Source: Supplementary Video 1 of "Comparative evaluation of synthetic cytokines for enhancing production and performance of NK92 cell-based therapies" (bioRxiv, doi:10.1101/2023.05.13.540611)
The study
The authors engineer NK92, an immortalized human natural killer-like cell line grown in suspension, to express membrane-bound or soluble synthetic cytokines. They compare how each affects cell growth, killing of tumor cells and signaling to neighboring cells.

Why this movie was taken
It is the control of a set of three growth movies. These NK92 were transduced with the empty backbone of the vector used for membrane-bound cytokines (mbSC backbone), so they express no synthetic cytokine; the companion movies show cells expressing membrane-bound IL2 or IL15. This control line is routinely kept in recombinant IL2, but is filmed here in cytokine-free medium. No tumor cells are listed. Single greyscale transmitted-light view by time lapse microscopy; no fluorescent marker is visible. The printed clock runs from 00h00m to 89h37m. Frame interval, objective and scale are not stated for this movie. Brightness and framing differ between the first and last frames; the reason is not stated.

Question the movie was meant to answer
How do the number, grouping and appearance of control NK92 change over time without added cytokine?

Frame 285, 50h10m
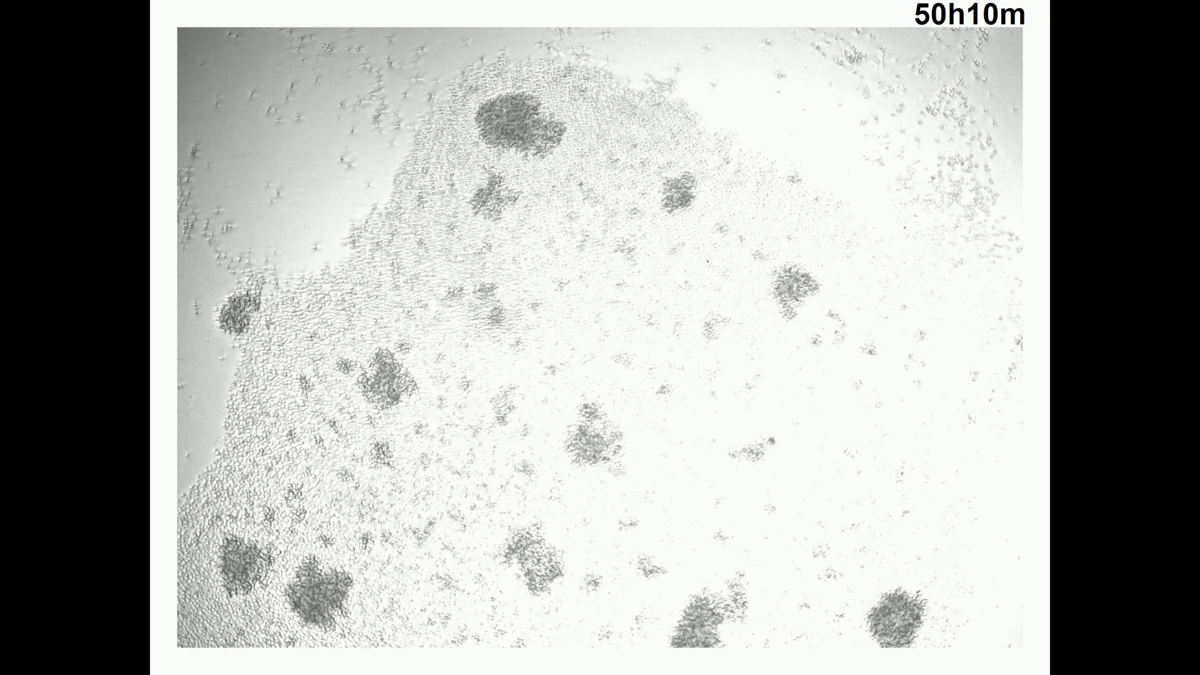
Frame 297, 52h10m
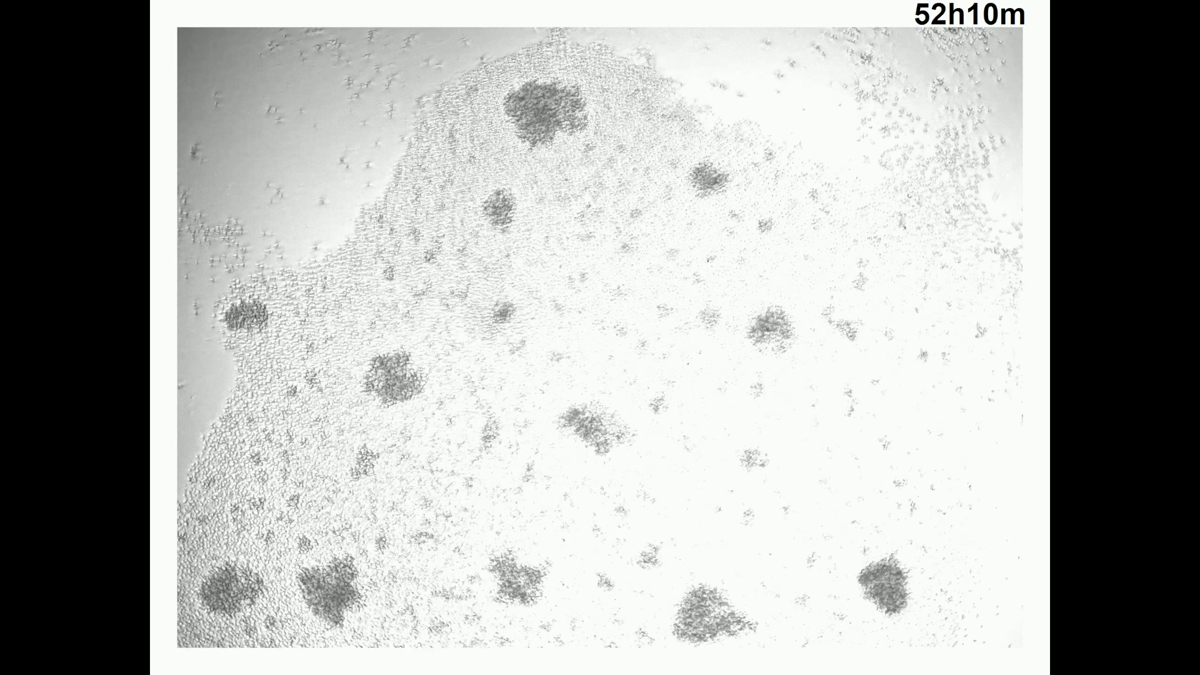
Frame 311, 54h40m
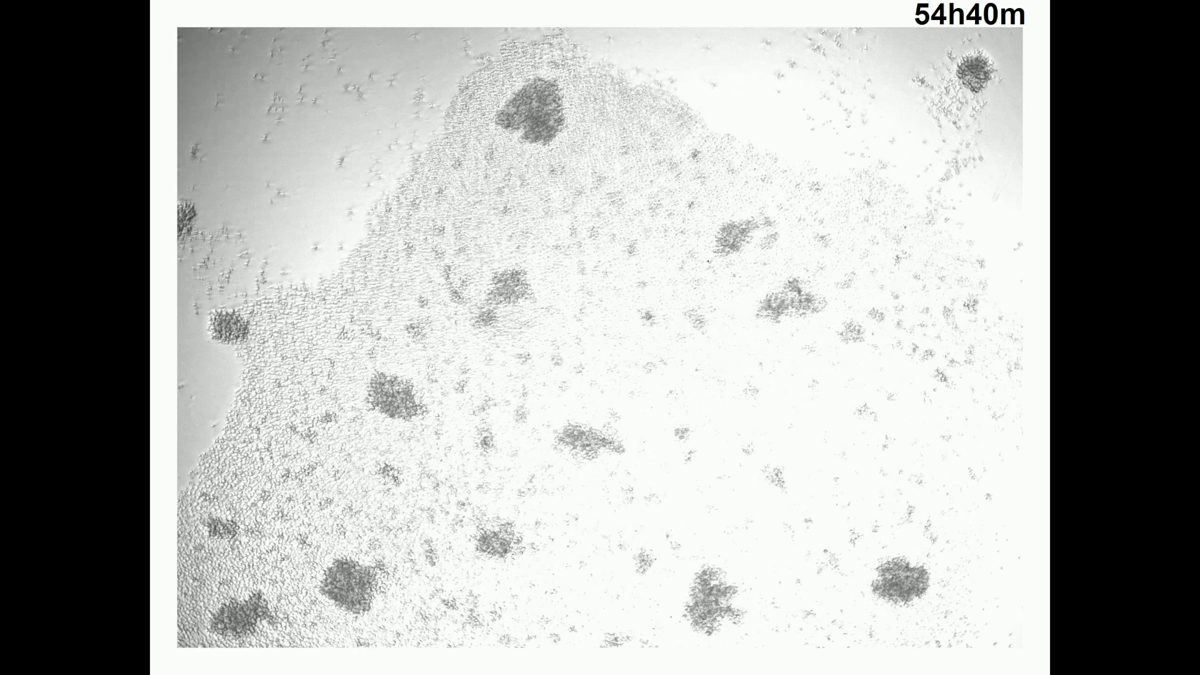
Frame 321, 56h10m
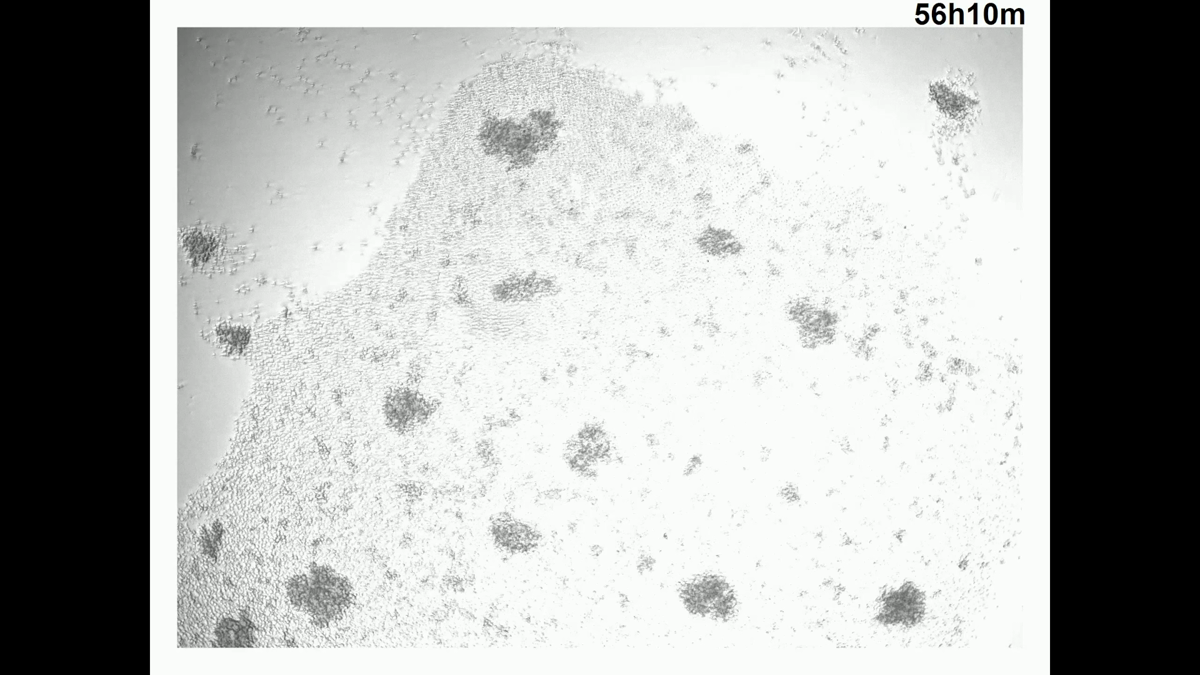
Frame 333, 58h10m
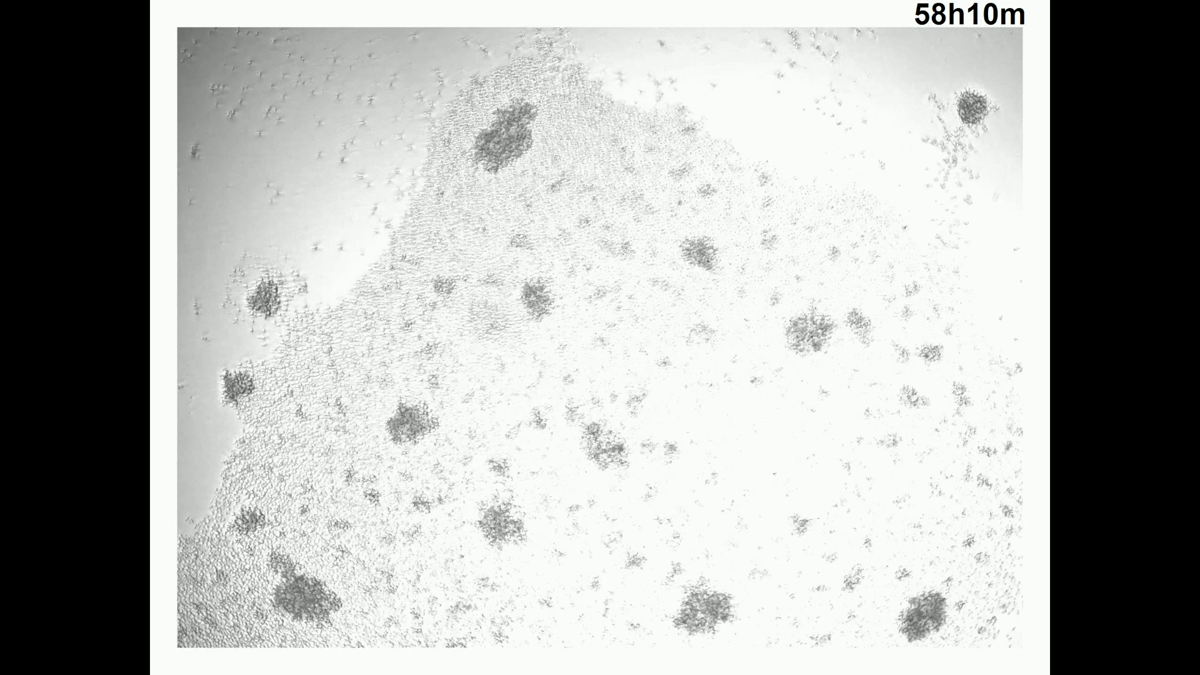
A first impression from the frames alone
Many small, similar-sized clumps form while the large aggregates dwindle, reversing the earlier coarsening. Seen: until about 31h to 37h the pattern coarsens into fewer, larger aggregates. From about 50h to 66h the right half goes from sparse specks to many discrete small clumps spread among the loose cells, while the top aggregate keeps shrinking. The small clumps gather and sometimes join, but few grow to the earlier large size. Established: simple irreversible adhesion should continue to favour fewer, larger aggregates. Inference: cells may retain contact formation but have weaker or shorter-lived contacts, setting a smaller stable clump size. Alternatives are local division, fragments of aggregates, or clumps carried in by flow. This suggests a change in the preferred aggregate size rather than simple loss of adhesion.

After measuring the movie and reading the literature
Big cell clumps shrink as small clumps multiply
In one well of control NK92 cells filmed without their growth factor, most big clumps shrank while loose cells and small clumps filled the space between them, and most of the rise in small clumps goes with how crowded the loose cells were, though why the big clumps shrink is not shown.

The cause is not tested by this movie: there is one control well, no marker for adhesion or death, and 30 min gaps prevent following single cells. What follows separates what is seen from what is inferred.

NK92 need IL2 and grow as clumps. Here they were filmed without it. The first reader saw early coarsening reverse after about 50 h, and proposed a smaller preferred clump size. The reversal is real. In the right half, clumps under 300 px2 number 3-11 at 19-47 h, 37 at 63 h and 17 at 89 h, while the largest clump falls from 5216 px2 at 31 h to 1209. Eleven of 14 tracked large aggregates shrank by over 10%; three did not. Lighting is steady, though up to 46% of pixels are clipped. The small clumps are not of one size: variation is broad (CV 0.82).

The small clumps sit among loose cells, whose signal rises about 2.7-fold between 31 and 67 h, unevenly, as the large-aggregate signal falls. Small clumps were already in the crowded lower-left carpet at 31-50 h. Comparing areas of equal crowding removes most of the rise: 1.65 clumps per tile at 42-50 h, 1.77 at 50-67 h, with mean area 194 and 180 px2. Some change remains: 14% more with the stricter loose-only measure, and more in single bins. The early period has only four frames, and the comparison leaves out clumps over 1000 px2, so it cannot rule out a lower ceiling on clump size.

Chance overlap accounts for much of the count; one of two shuffles matches it late, but shuffled clumps are smaller, so local clustering persists. Four of 88 new small tracks grow large; 51 start in the interior, 27 at the border and 10 beside a large aggregate, so import contributes.

Small clumps also form in both cytokine-expressing wells. At equal crowding the mbIL2 clumps are fewer and larger, which favours the reader's idea of weaker clustering in the control, but mbIL15 does not show the same clearly, and each is one well.

The paper prints the 37 h and 85 h states in Fig. 3A and reports live counts near zero by day 4; it does not analyse the sequence. NK-92 death on IL2 withdrawal is known. I judge crowding-driven small clumps in a failing culture most likely, about 60%, and arrested coarsening possible, about 20%. Labelled cells, unclipped exposure, replicate wells and IL2 rescue would decide.

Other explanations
1. Weaker or shorter contacts giving a smaller stable clump size (reader's view), about 20%. For: 4 of 88 new small tracks grow large; 11 of 14 large ones shrink; mbIL2 clumps larger at equal density; clumps larger than in shuffled images, so clustering persists. Against: little time change in small-clump size at equal density and no size peak. Contact lifetime untested; control-mbIL2 gap is one well each, and mbIL15 at density 5-10, 67-78 h (168-172 px2) does not exceed the control (192-203).
2. Import by flow, a contributor: 27 of 88 new small tracks start at the box border, mean downward drift 5.9 +- 0.8 px/h, horizontal 0.4 +- 0.75. Against as sole cause: 51 of 88 start in the interior; block motion incoherent before 75 h though a synthetic shift was recovered.
3. Fragments of large aggregates, minor: 10 of 88 start beside one; 30 min gaps can hide events.
4. Local division, about 5%: median growth near zero, falling live counts; single divisions cannot be seen.
5. Chance overlap of loose cells: explains much of the count. With 16 px shuffling, shuffled counts equal observed from about 55 h (41 seen against 33.9 at 62.7 h, 38 against 37.2 at 64.7 h, 26 against 31.1 at 88 h); with 8 px, 41 against 22.1 and 26 against 22.6. Shuffled areas are smaller (about 90-135 against 135-215).
6. Exposure artefact, under 5% for the trend: illumination constant.

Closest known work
Nearest: PMC10561086 (opened): IL2 withdrawal reduces growth and viability of parental NK-92 until they die. Same withdrawal and loss; no clump dynamics in passages read.
PMC11555828 (opened): NK-92MI aggregates, about 396 um by day 14 in static culture, size affects survival; IL2-independent cells, growing not shrinking.
PMC5225448 (opened): primary mouse NK clusters share IL2, LFA-1 at contacts; no dissolution on withdrawal in passages read.
PMC10086201 (opened): membrane-IL2 NK-92 cluster at once and grow without IL2; no control clump shrinkage in passages read.
PMC11057410 (not opened, abstract): aggregation and detachment in INA-6 myeloma.
Left as new after eight searches: only the timed sequence of shrinking large, thickening loose and rising-then-falling small clumps in one NK-92 well.

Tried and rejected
Regular spacing: near random. Coherent flow: incoherent before 75 h. Texture segmentation of the left half and of mbIL15 merges the carpet into one object, so those sizes are not used. Local-background outlines traced the carpet. My earlier statement that number and size hardly change at equal density was too strong and is replaced by the bootstrap estimates of a check. Tracks in a check that jumped between a small and a large object are not used for the shrinkage count, which comes from a check.

